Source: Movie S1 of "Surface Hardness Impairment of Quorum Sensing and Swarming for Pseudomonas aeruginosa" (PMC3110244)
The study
The authors grow the bacterium P. aeruginosa on semi-solid agar plates of different hardness and ask how the surface affects swarming (group spreading in a thin liquid film, driven by flagella), quorum sensing, and production of rhamnolipid, a surfactant the cells make.

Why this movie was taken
It is one of a pair filmed at the swarm edge, one on soft and one on hard agar; this is the soft one (0.4% Noble agar). The strain is wild-type (ATCC 15692), grown on FAB-glutamate medium; swarm plates were incubated at 30°C, and the edge was filmed after 40 hours. Single panel, phase contrast, greyscale, with no fluorescent marker. Recorded at 15 frames per second for 20 s (300 frames), so about 0.067 s per frame. No clock is printed. A white scale bar is at lower right; its length is not stated for the movie (bars in the paper's comparable microscope overlays are 200 µm).

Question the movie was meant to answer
Are cells at the swarm edge on soft agar moving, and does the edge itself change over 20 s?

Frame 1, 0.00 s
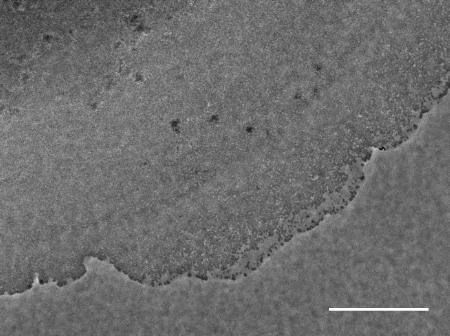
This is the rim of a *Pseudomonas aeruginosa* swarm, a crowd of rod-shaped cells in a thin film of liquid on soft agar. From other work, each cell swims with a rotating polar flagellum, and the film is fed by water from the gel. When the population is dense enough, quorum sensing through the Rhl system switches on rhamnolipid synthesis; this surfactant lowers surface tension so the film can wet new agar. Swimming inside the film and advance of its margin are therefore separate processes, and the movie tests both over 20 s.

At 40 hours the swarm is densely populated: unlabelled cells, seen by their refractive contrast, make a fine grain right up to a sharp boundary with apparently uncolonised agar. Along much of the margin, dark bodies line up against the boundary, with a sparser strip behind them in places. These may be cells or small clusters held where the film thins and surface tension confines them. The margin is lobed and notched, suggesting that the film's contact line is locally pinned or that its lobes advanced unevenly. The scattered dark clumps farther inside are probably cell aggregates. One frame cannot show whether the cells are swimming or the margin is advancing.

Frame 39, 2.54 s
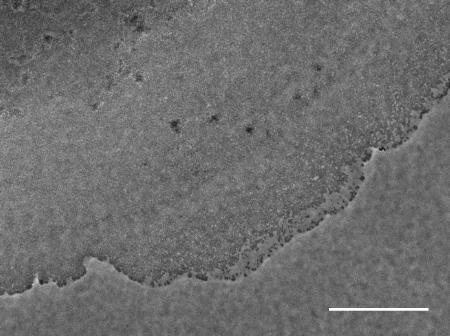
The swarm is behaving as two populations: cells that are probably swimming inside the film, and a rim of bodies that keep their neighbours. Behind the margin, the fine grain of cells is continually rearranged, losing about half of its pattern in half a second, while the bare agar shows only random noise. Flagellar swimming is the likeliest cause, although in other work free *P. aeruginosa* swims at tens of micrometres per second, which would scramble the pattern faster still. Crowding, reversals or overlapping cells probably slow the turnover, and single cells cannot be followed.

The interior clumps hold their shape and place for now, and no fast bulk stream is evident. Most dark bodies lining the margin, and the sparser strip behind them, also persist, which favours trapped cells or clusters. The margin itself may already be creeping: nearly every lobe lies very slightly farther out, by less than about 1 µm if the bar is 200 µm, while the agar beyond has not shifted. Such a small step is near the limit of measurement.

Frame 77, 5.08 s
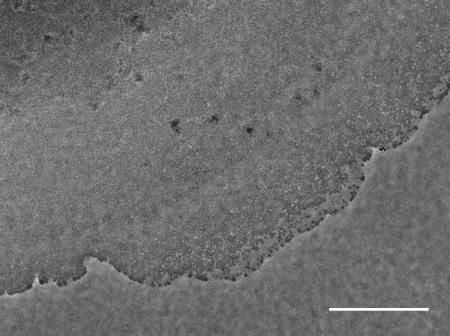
The swarm is advancing, slowly and unevenly, while its cells churn much faster inside the film. The fastest stretches of the margin now lie about 1.5 µm farther out than at the start if the bar is 200 µm, roughly 0.3 µm per second, while the notches and the stretch beside the large notch have scarcely shifted. Because the bare agar stays still, this is not drift of the plate. Behind the rim, the specks turn over without visibly travelling, as expected if cells swim independently. This band is coarser-grained than the interior, perhaps because the film thins toward its edge and fewer cells overlap.

One interior clump has begun to creep outward by about a micrometre, while its larger neighbour stays put, so the first is probably carried by the film and the second stuck to the agar. On the same scale many dark rim bodies are several micrometres wide, favouring small clusters over single cells. Free swimmers could cover this distance in a fraction of a second, so wetting, surface tension and fluid supply probably set the pace of the edge.

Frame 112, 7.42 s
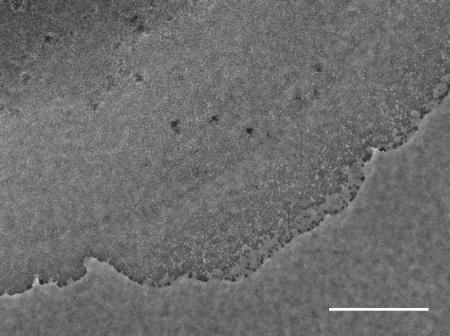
The swarm continues to creep outward while its cells reshuffle within the film. In the band behind the rim, the specks turn over as before with no slowing, consistent with sustained flagellar swimming; their prominence fluctuates, so the slight brightening noted at 5.08 s was not a lasting change. The fastest stretches of margin have now moved about 2 µm if the bar is 200 µm, and the dark bodies lining them move with the boundary, as expected if they are held at the contact line. The large notches lag behind, suggesting stronger pinning there. The largest interior clump is almost stationary although a neighbour has crept toward the margin by a similar 2 µm, so clumps differ in how firmly they are attached.

Along the inner border of the sparser strip, cells have begun to clear from a small rounded pocket that looks paler than its surroundings. Local thinning of the film, or surfactant or matrix that excludes cells, could open such a gap. In general, a flagellum delivers roughly a piconewton of thrust, while capillary forces on a cell at a liquid edge can reach nanonewtons, so individual swimmers probably cannot push the margin outward unaided.

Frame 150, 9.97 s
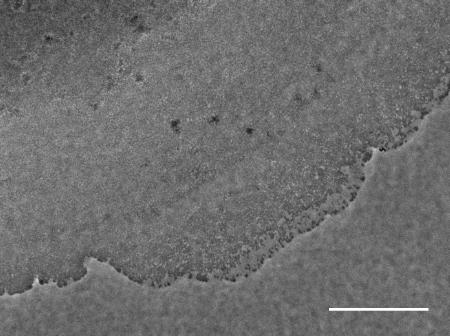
The swarm is still active and its rim still creeps forward at the same pace as before, with the fastest stretches about 3 µm out after ten seconds if the bar is 200 µm. The grain of cells behind the margin also drifts outward at about 0.3 µm per second while it churns, so film and cells seem to move forward together rather than the edge alone. The drift is hidden in brief comparisons because the pattern scrambles first. Brownian jostling could contribute to the churning, but it typically shifts a bacterium by less than a cell length in 0.4 s, so swimming remains the better explanation, though unproven without cell tracks. Sustained swimming would mean the cells are energised: in other work, the *P. aeruginosa* flagellum is turned by the proton-driven MotAB and MotCD stators, and loss of MotCD abolishes swarming (PMC11005332).

The largest interior clump stays almost in place, which favours attachment, while two nearby clumps have crept about 2 µm toward the margin. The inner border of the sparser strip is more distinct because the new pale pocket there persists and has become clearer. The notches remain the slowest parts of the rim.

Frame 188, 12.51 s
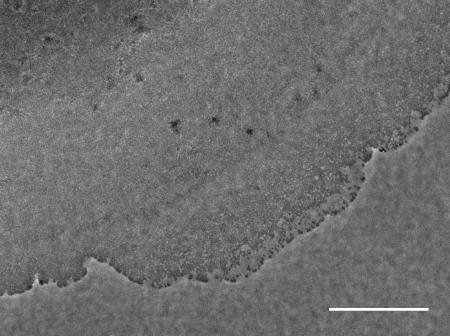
The swarm keeps the same division: fast stirring inside the film and a slow, steady advance of its rim. In the band behind the margin the specks turn over at much the same rate, with no lasting slowdown, as expected from continued swimming; their softer look at the end is within the earlier fluctuation and could be focus. Underneath the stirring, the cell layer still drifts outward.

The pale pocket on the inner border of the sparser strip has become still clearer, so cells are staying out of it for seconds at a time despite the churning beside it. Dark bodies a little farther along now form a ring around another pale centre. The nearby stirring therefore does not readily mix cells into this zone.

The fastest stretches of margin have advanced about 4 µm in 12.5 s if the bar is 200 µm, or roughly 1.2 mm per hour, while the stretch beyond the large notch has hardly moved. *Bacillus subtilis* swarms were measured at 2 mm per hour in other work (PMC6491038), so this edge would be spreading at an ordinary swarm pace, with pinned points holding parts of it back.

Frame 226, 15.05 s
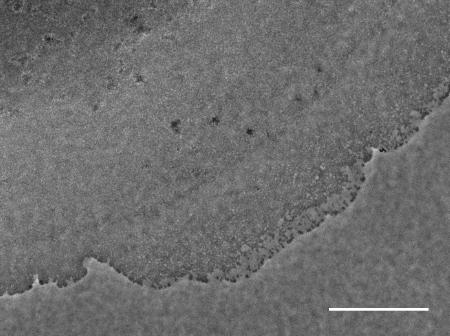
The swarm holds its steady state of fast stirring with slow advance, and the fastest stretches of margin are now about 5 µm farther out than at the start if the bar is 200 µm. Soft agar probably helps sustain this motion, since a 0.4% gel gives up water readily and can keep the film deep enough for flagella to turn freely. In the band behind the rim, the specks keep turning over without visibly travelling. In other work, a higher rate of flagellar reversals goes with stronger swarming in *P. aeruginosa*, though how reversals help is unclear (PMC10540860); they cannot be resolved here.

Deeper in the swarm, the finer grain loses about half of its pattern in half a second, as near the rim, so cells are probably swimming there too. In the darkest, deepest region some clumps have crept outward by about 4 µm, whereas others nearby have moved only about 1 µm, suggesting that some are carried by the film and others are stuck. The pale pockets of the sparser strip remain. The notches lag while the lobes move, so the contact line is pinned at points rather than along its whole length.

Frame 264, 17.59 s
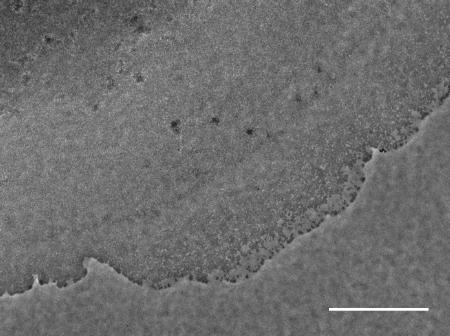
The swarm did not visibly change state: its cells still stir within a film whose lobes creep outward. Behind the rim, the specks turn over with no lasting slowdown, so swimming, still the likeliest cause, has probably persisted for more than 17 s. Their slightly stronger contrast now is within the earlier fluctuation. A tiny dark body nearer the rim returns to its place after small wobbles, so it is probably attached, while the clumps that have been creeping move on a little farther.

The fastest stretches of margin have advanced between 5 and 6 µm if the bar is 200 µm, at an almost constant rate, whereas the far notch has shifted by only about 1 µm. The advance is therefore continuous over these seconds, without visible jumps. Fluid drawn from the gel is one likely driver: in models built on other swarms, water entering the cell layer near its edge expands the film (PMC10540860). Stirring probably carries nutrients and signals over short distances and keeps cells ready to occupy the new film. Rhamnolipid's contribution to wetting cannot be judged from this movie.

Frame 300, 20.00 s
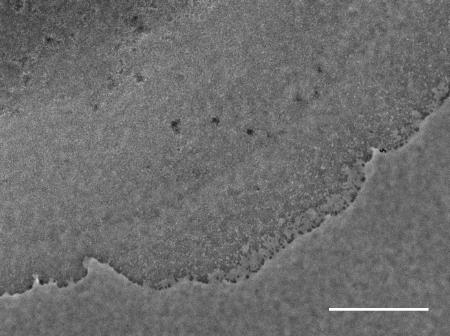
The swarm ends the 20 s with active cells inside a film whose edge has advanced slightly and unevenly. If the bar is 200 µm, the fastest lobes have moved about 6 to 7 µm, the large notch about 2 µm and the rim beyond it less than 1 µm. Behind the rim, the specks still turn over, while the whole cell layer drifts outward at about 0.3 µm per second, close to the pace of the advancing lobes. This fits swimming on top of a slow flow or expansion of the film. Each speck may be several overlapping cells, so its turnover shows activity and gives no swimming speed.

Most dark rim bodies persist and have travelled outward with the boundary, and the sparser strip keeps its pale pockets. For the movie's question, the cells are very probably moving, and the edge does change, by a few micrometres. Advance is tens of times slower than free swimming, so motility alone does not set it; wetting, fluid supply and growth probably do. Whether softness sustains the motion needs the hard-agar movie.

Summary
The swarm is a dense population in a thin liquid film on soft agar. In other work, polar flagella move the cells through such a film, while rhamnolipid helps it wet new agar. From 0 to 20 s the cells kept rearranging, both behind the rim and deeper inside: the grain lost about half of its pattern in half a second, with no lasting slowdown, most probably through swimming.

Beneath this stirring, the cell layer and most of the margin crept outward together. If the bar is 200 µm, the cells drifted at about 0.3 µm per second and the fastest lobes advanced 6 to 7 µm at a nearly constant rate, roughly 1.2 mm per hour. The notches lagged and the rim beyond the large notch hardly moved. Some clumps were carried a few micrometres toward the margin while neighbours stayed put. The agar and the pinned rim stayed still, which argues against stage drift. Small pale pockets opened along the inner border of the sparser strip and lasted to the end.

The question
The movie answers it. Cells at the soft-agar edge are very probably moving, since their grain turns over throughout while the bare agar shows only noise. No individual cells could be tracked, so speed and the fraction swimming remain unknown.

The edge also changes, slightly and unevenly: its lobes advance steadily from the first seconds while its notches hold back. In the paired hard-agar movie the picture differs: clusters near the rim keep more than nine-tenths of their pattern over half a second, there is almost no shared outward drift, and most of the margin stays in place. This fits softer agar sustaining motion and spreading, but one movie of each cannot prove it, and the two edges also differ in how densely the cells are packed.

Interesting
First, cells and lobes creep outward at similar speeds past pinned notches. This could mean slow film flow, fed by water from the gel, or expansion of the growing cell layer. I am confident of the shift and unsure of its cause. Tracer beads and filming for minutes, with a non-flagellated mutant placed in the film, would test it.

Second, pale pockets open between about 6 and 12 s at the border of the sparser strip and then persist. The film there may be too thin for swimming, or surfactant or matrix may exclude cells. The pockets are clear; whether the whole strip widens is not. Film-thickness interferometry, GFP-labelled cells and an *rhlA* mutant, which makes no rhamnolipid, would help.

Third, dark bodies line much of the margin and travel with it. They could be capillary-trapped cells, small clusters or merely film-edge optics; keeping their individual arrangement as they move favours trapped clusters, with moderate confidence. Higher magnification and a membrane dye could separate these.

